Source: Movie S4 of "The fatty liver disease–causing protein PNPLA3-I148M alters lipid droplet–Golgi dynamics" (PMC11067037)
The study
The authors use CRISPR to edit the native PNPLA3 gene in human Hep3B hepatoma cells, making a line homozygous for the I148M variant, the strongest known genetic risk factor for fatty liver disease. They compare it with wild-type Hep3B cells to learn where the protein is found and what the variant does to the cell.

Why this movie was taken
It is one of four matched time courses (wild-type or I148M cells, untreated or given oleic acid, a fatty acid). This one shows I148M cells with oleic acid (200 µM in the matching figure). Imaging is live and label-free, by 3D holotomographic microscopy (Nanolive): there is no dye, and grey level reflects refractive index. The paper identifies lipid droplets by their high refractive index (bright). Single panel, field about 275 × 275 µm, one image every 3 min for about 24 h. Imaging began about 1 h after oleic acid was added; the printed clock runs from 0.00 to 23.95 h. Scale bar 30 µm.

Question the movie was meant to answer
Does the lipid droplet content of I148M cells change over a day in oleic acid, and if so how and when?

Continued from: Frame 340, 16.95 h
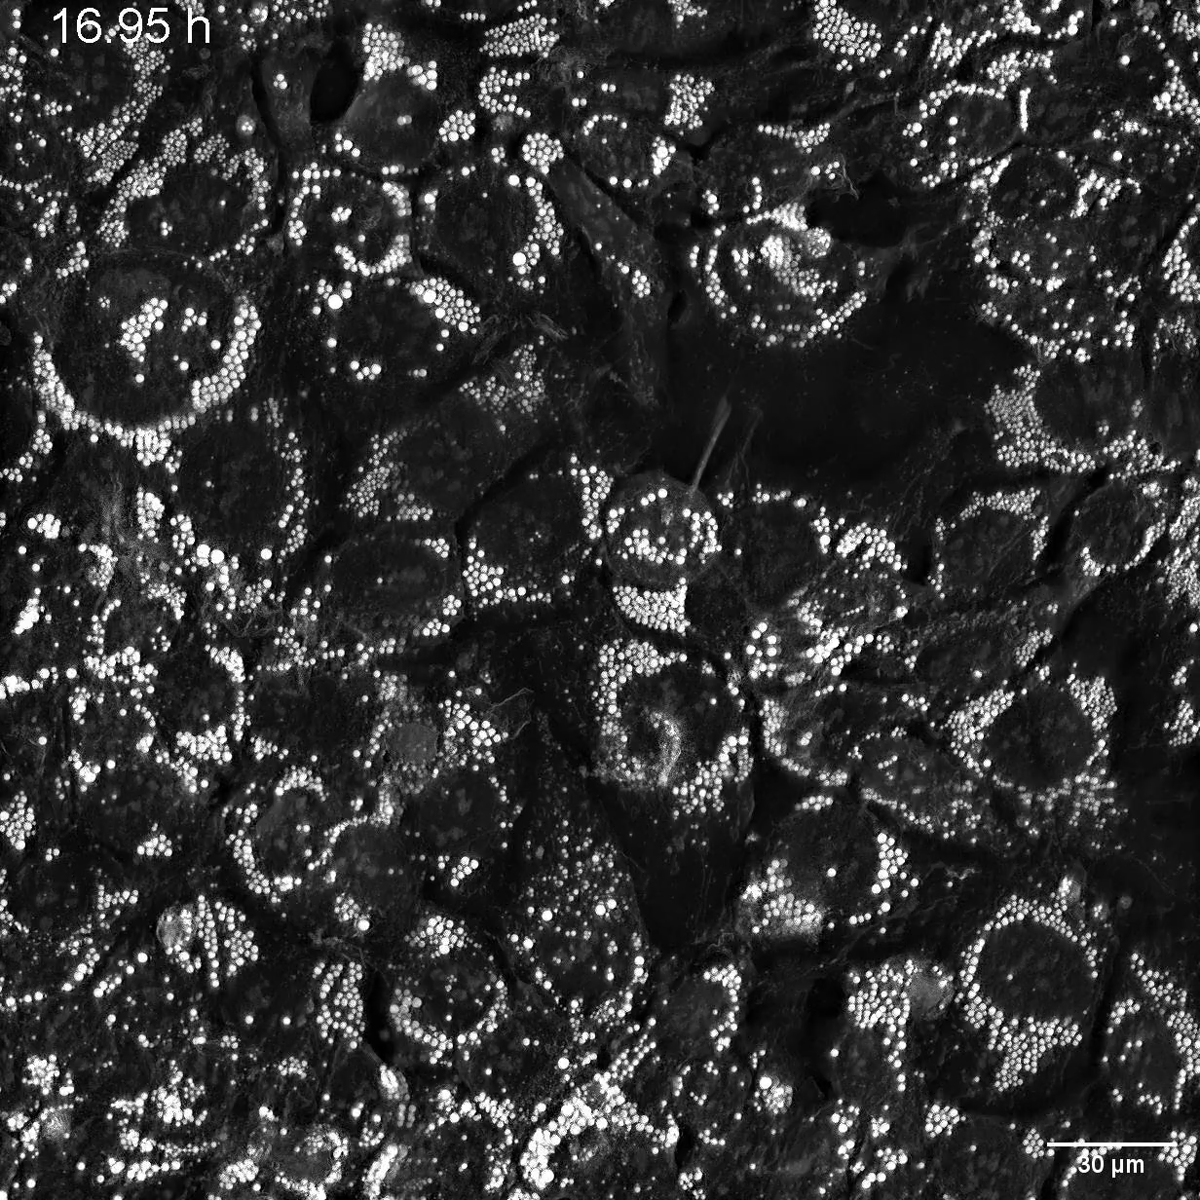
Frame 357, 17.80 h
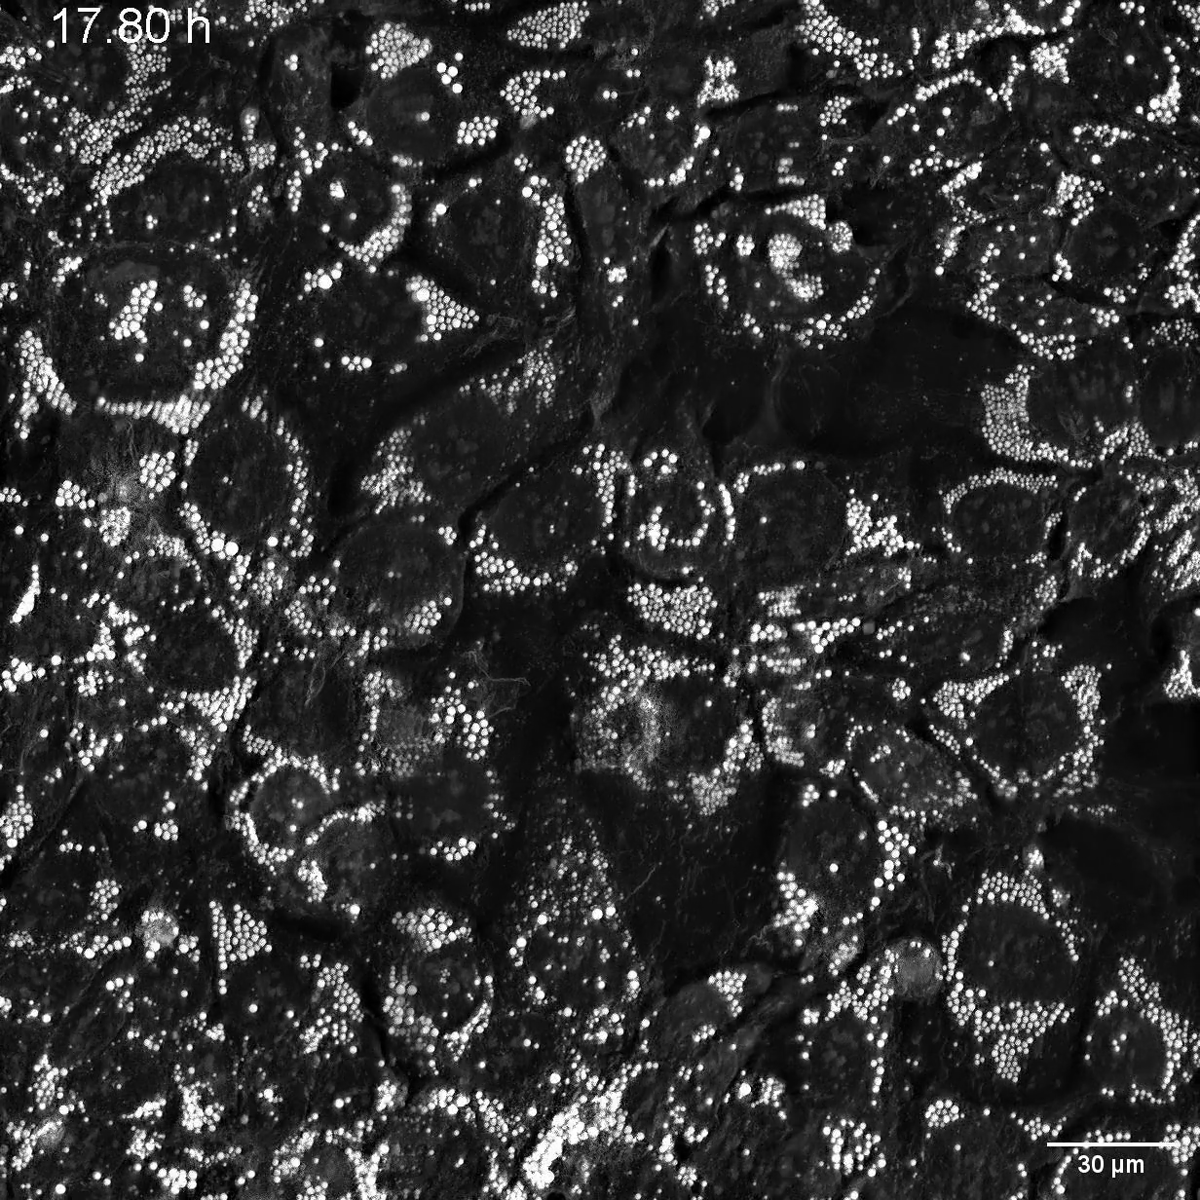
The divided I148M cells go on settling back into interphase, and the sheet slowly re-covers the opened space. The lower daughter of the ring-bearing cell loses its bridge stub between about 17.10 and 17.40 h. It flattens until its droplets resolve into a loose perinuclear ring, so the stub was probably resorbed or shed after abscission. The upper daughter closes the small gap above it and keeps an outer arc of droplets plus a compact central clump. Faint, nearly droplet-free texture appears along the main gap's lower edge, probably thin lamellae advancing by actin polymerisation ahead of the fat, which stays near the nuclei.

On the left, storage sites keep being remodelled: the cell below the upper-left crescent extends its one-sided arc into an almost complete ring, and loose droplets beside it gather into small rosettes. These shifts are gradual, and the droplets stay separate and similar in size. Field-wide droplet content does not change measurably in this interval, but storage at the pace of recent hours would add only a few per cent, so this is not evidence that synthesis and breakdown have reached balance.

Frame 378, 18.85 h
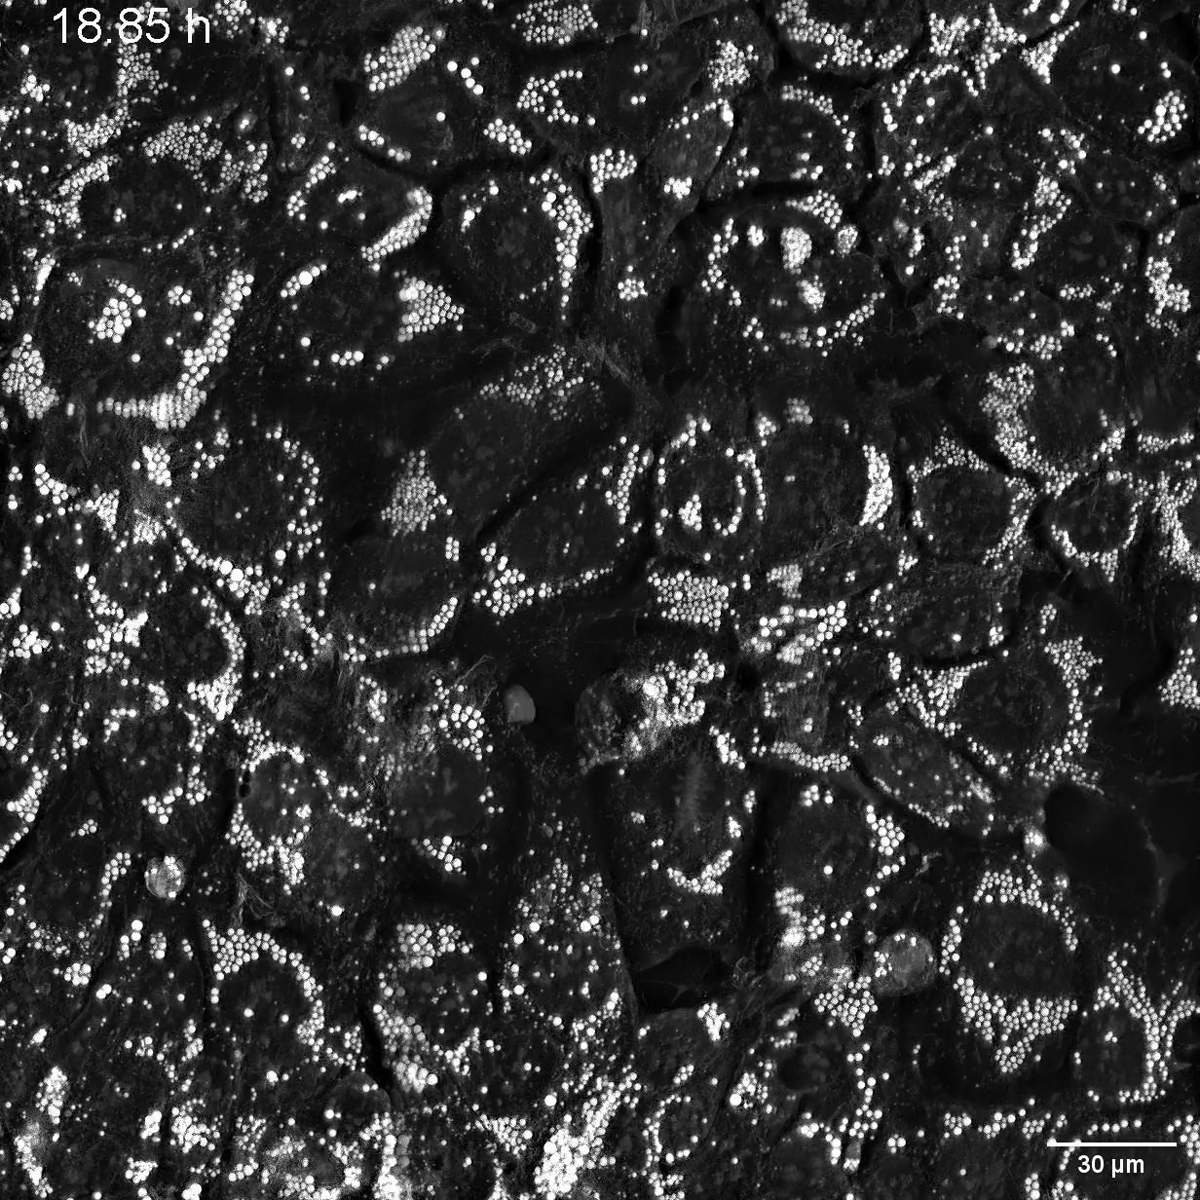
An I148M cell just below centre appears to enter mitosis and brings its fat with it. Its droplet-lined nuclear region first pushes into its own broad, droplet-poor margin. This is slow until about 18.30 h, then faster: the droplet ring opens and stretches downward as the nuclear outline fades, which suggests nuclear-envelope breakdown. Droplets end up in one clump beside a hazy, granular mass and a sparser arc at the far side, probably excluded from the space where the spindle forms. By 18.70 h the cleared centre holds a faint upright streak, still there at 18.85 h, when the lower margin has pulled back and opened a gap. A metaphase plate is the likeliest reading, although the cell stays spread and tethered rather than round, and a nuclear fold cannot yet be excluded.

Elsewhere, cells advance into the large gap above, narrowing it. A droplet clump beside it tightens into a crescent, while a ring at left loosens. Droplets stay separate. Any change in field-wide content, about 1–2%, is within the scatter for so short an interval.

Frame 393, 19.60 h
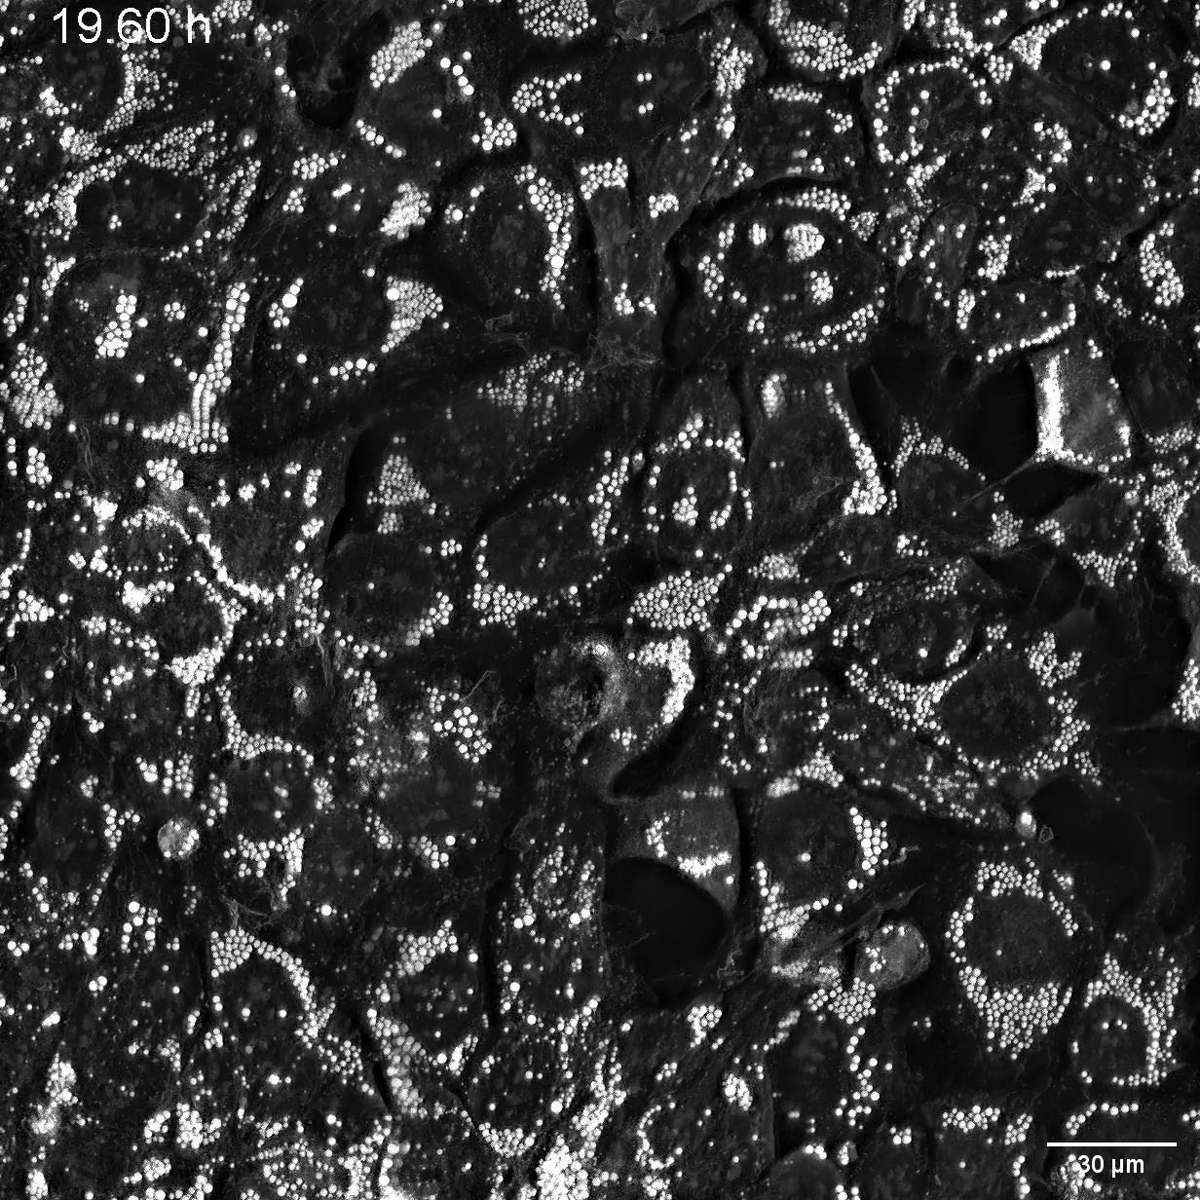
The I148M cell just below centre divides and shares its droplets between two daughters. Its upright plate persists until about 19.25 h, separates into two bands at 19.30 h, and by 19.35 h the bands lie well apart, one up toward the granular mass and one down toward the gap: anaphase along a tilting axis. The cell then cleaves, and by 19.50 h the two bodies have parted except for a narrow link, probably the intercellular bridge. The upper daughter keeps the dense droplet clump and the lower a thinner arc, so the shares look unequal. Both stayed attached throughout, so these cells need not round fully to divide.

At upper right, a spread cell draws in from about 19.20 h and is a compact wedge by 19.50 h, still tethered at its corners, with droplets crushed into a dense band along its withdrawn margin. It is probably rounding for mitosis too, though contraction alone is possible. Its brightness reflects packing and thickness. The adjoining perinuclear ring breaks into an arc and a clump as gaps open around it, perhaps because the shared contacts give way. Elsewhere droplets remain separate, and field-wide content changes by no more than about 2%.

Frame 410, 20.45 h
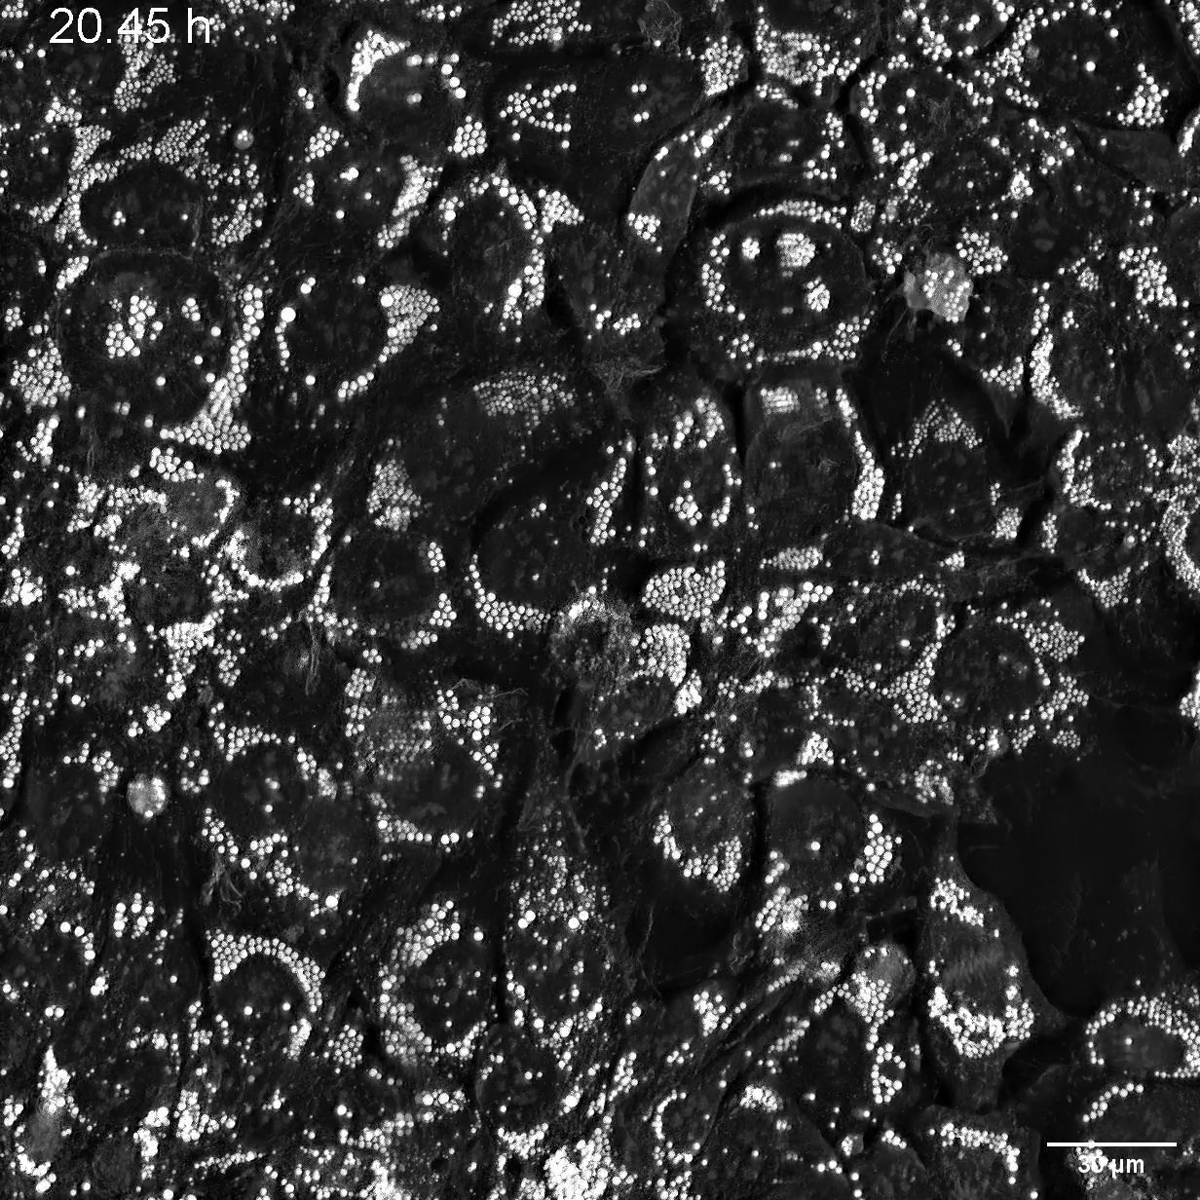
Another I148M cell, the lower-right ring-bearing one, probably enters mitosis. Its droplet ring is intact at 19.75 h but breaks up by 19.90 h as the nuclear outline fades, suggesting nuclear-envelope breakdown. A faint streak, probably the metaphase plate, appears by 20.00 h and swings toward horizontal by 20.45 h. Droplets then lie in unequal caps on either side, probably excluded from the spindle. The cell stays tapered and tethered, and its withdrawal widens the gap.

The upper-right wedge divides: it shows a hazy central band by about 19.80 h, pinches at 19.90 h, and is two droplet-bearing bodies by 20.00 h that flatten by 20.45 h. The two daughters just below centre respread, each around a clear nucleus with droplets at its side, so both re-form nuclei within about an hour of anaphase.

A compact granular body nearby, visible by 20.15 h, may be a dying cell or fragment. Droplets are shared and repacked, with no clear change in field-wide content over this interval.

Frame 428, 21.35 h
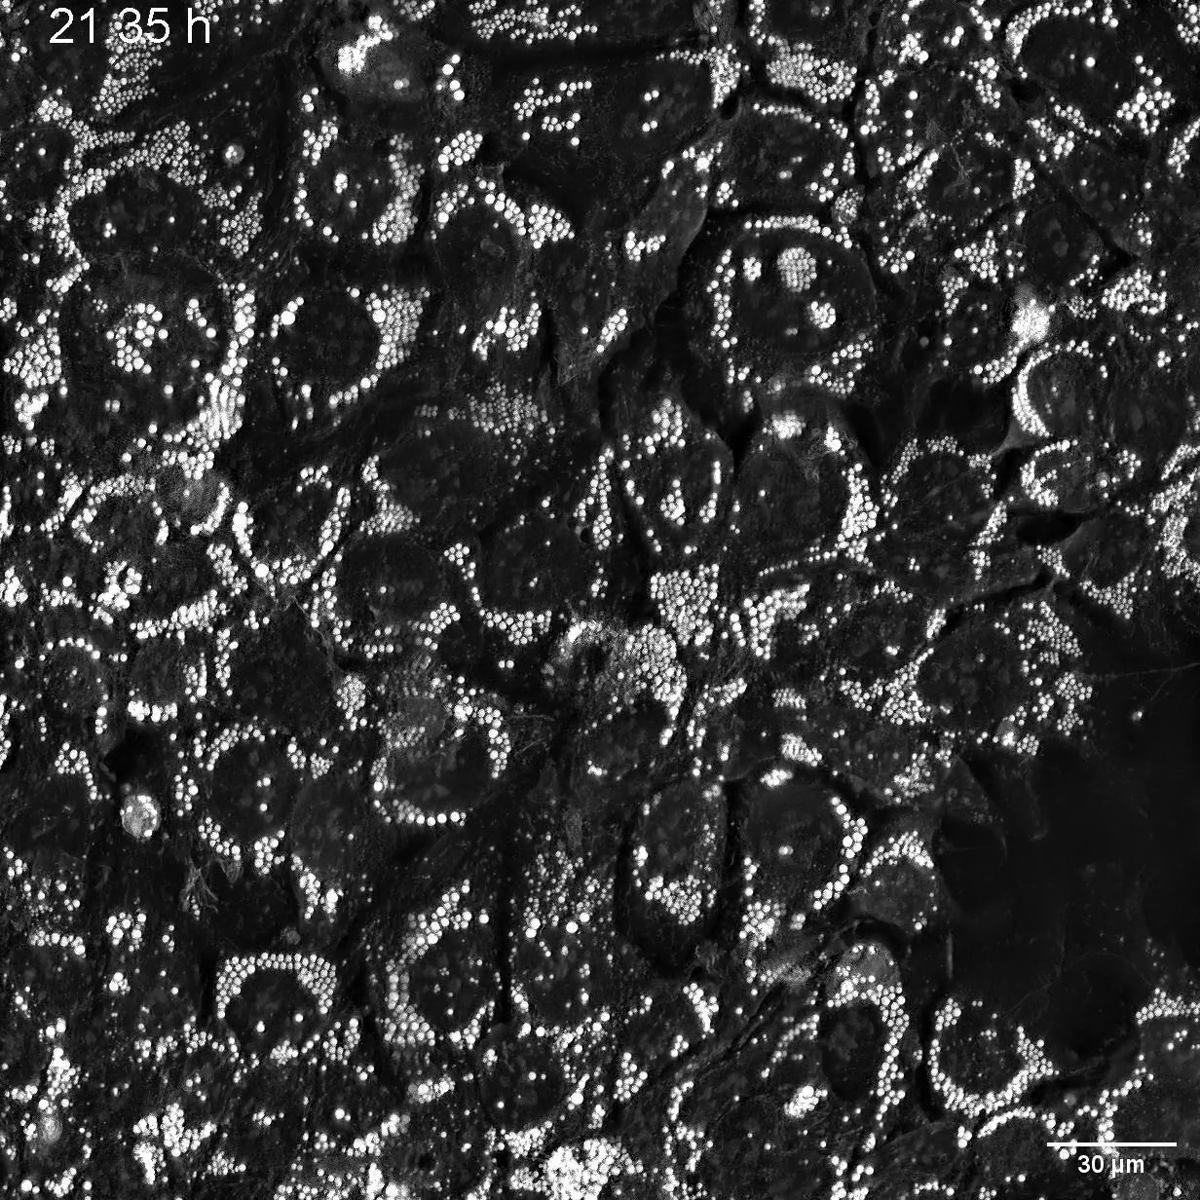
The lower-right I148M cell completes division, showing that its fat is shared unequally. The plate-like streak lies between the droplet caps at 20.45 h. By 20.60 h it has become two fainter bands, probably separating chromosomes, and by 20.65–20.70 h the cell has cleaved into two bodies joined by a thin strand. Cleavage is fast, probably driven by an actomyosin ring, while respreading takes longer. By 21.35 h the lower daughter carries a deep droplet crescent around a clear nuclear region, and the smaller upper one has only a modest cap; just after cleavage the lower one held roughly 1.5–1.9 times the droplet area of the upper. Droplets probably follow whichever half they occupied as the spindle excluded them, so division could add to the uneven loading seen throughout.

A cell just below the lower daughter also rounds by 21.00 h and respreads by 21.35 h; it may be another dividing cell, but no cleavage is visible. The upper-right granular body shifts and becomes smaller and denser, consistent with dying material but not proof of it. Nearby cells respread and narrow the adjacent gap. Elsewhere perinuclear stores persist, and droplet area across the field edges up by about 3%.

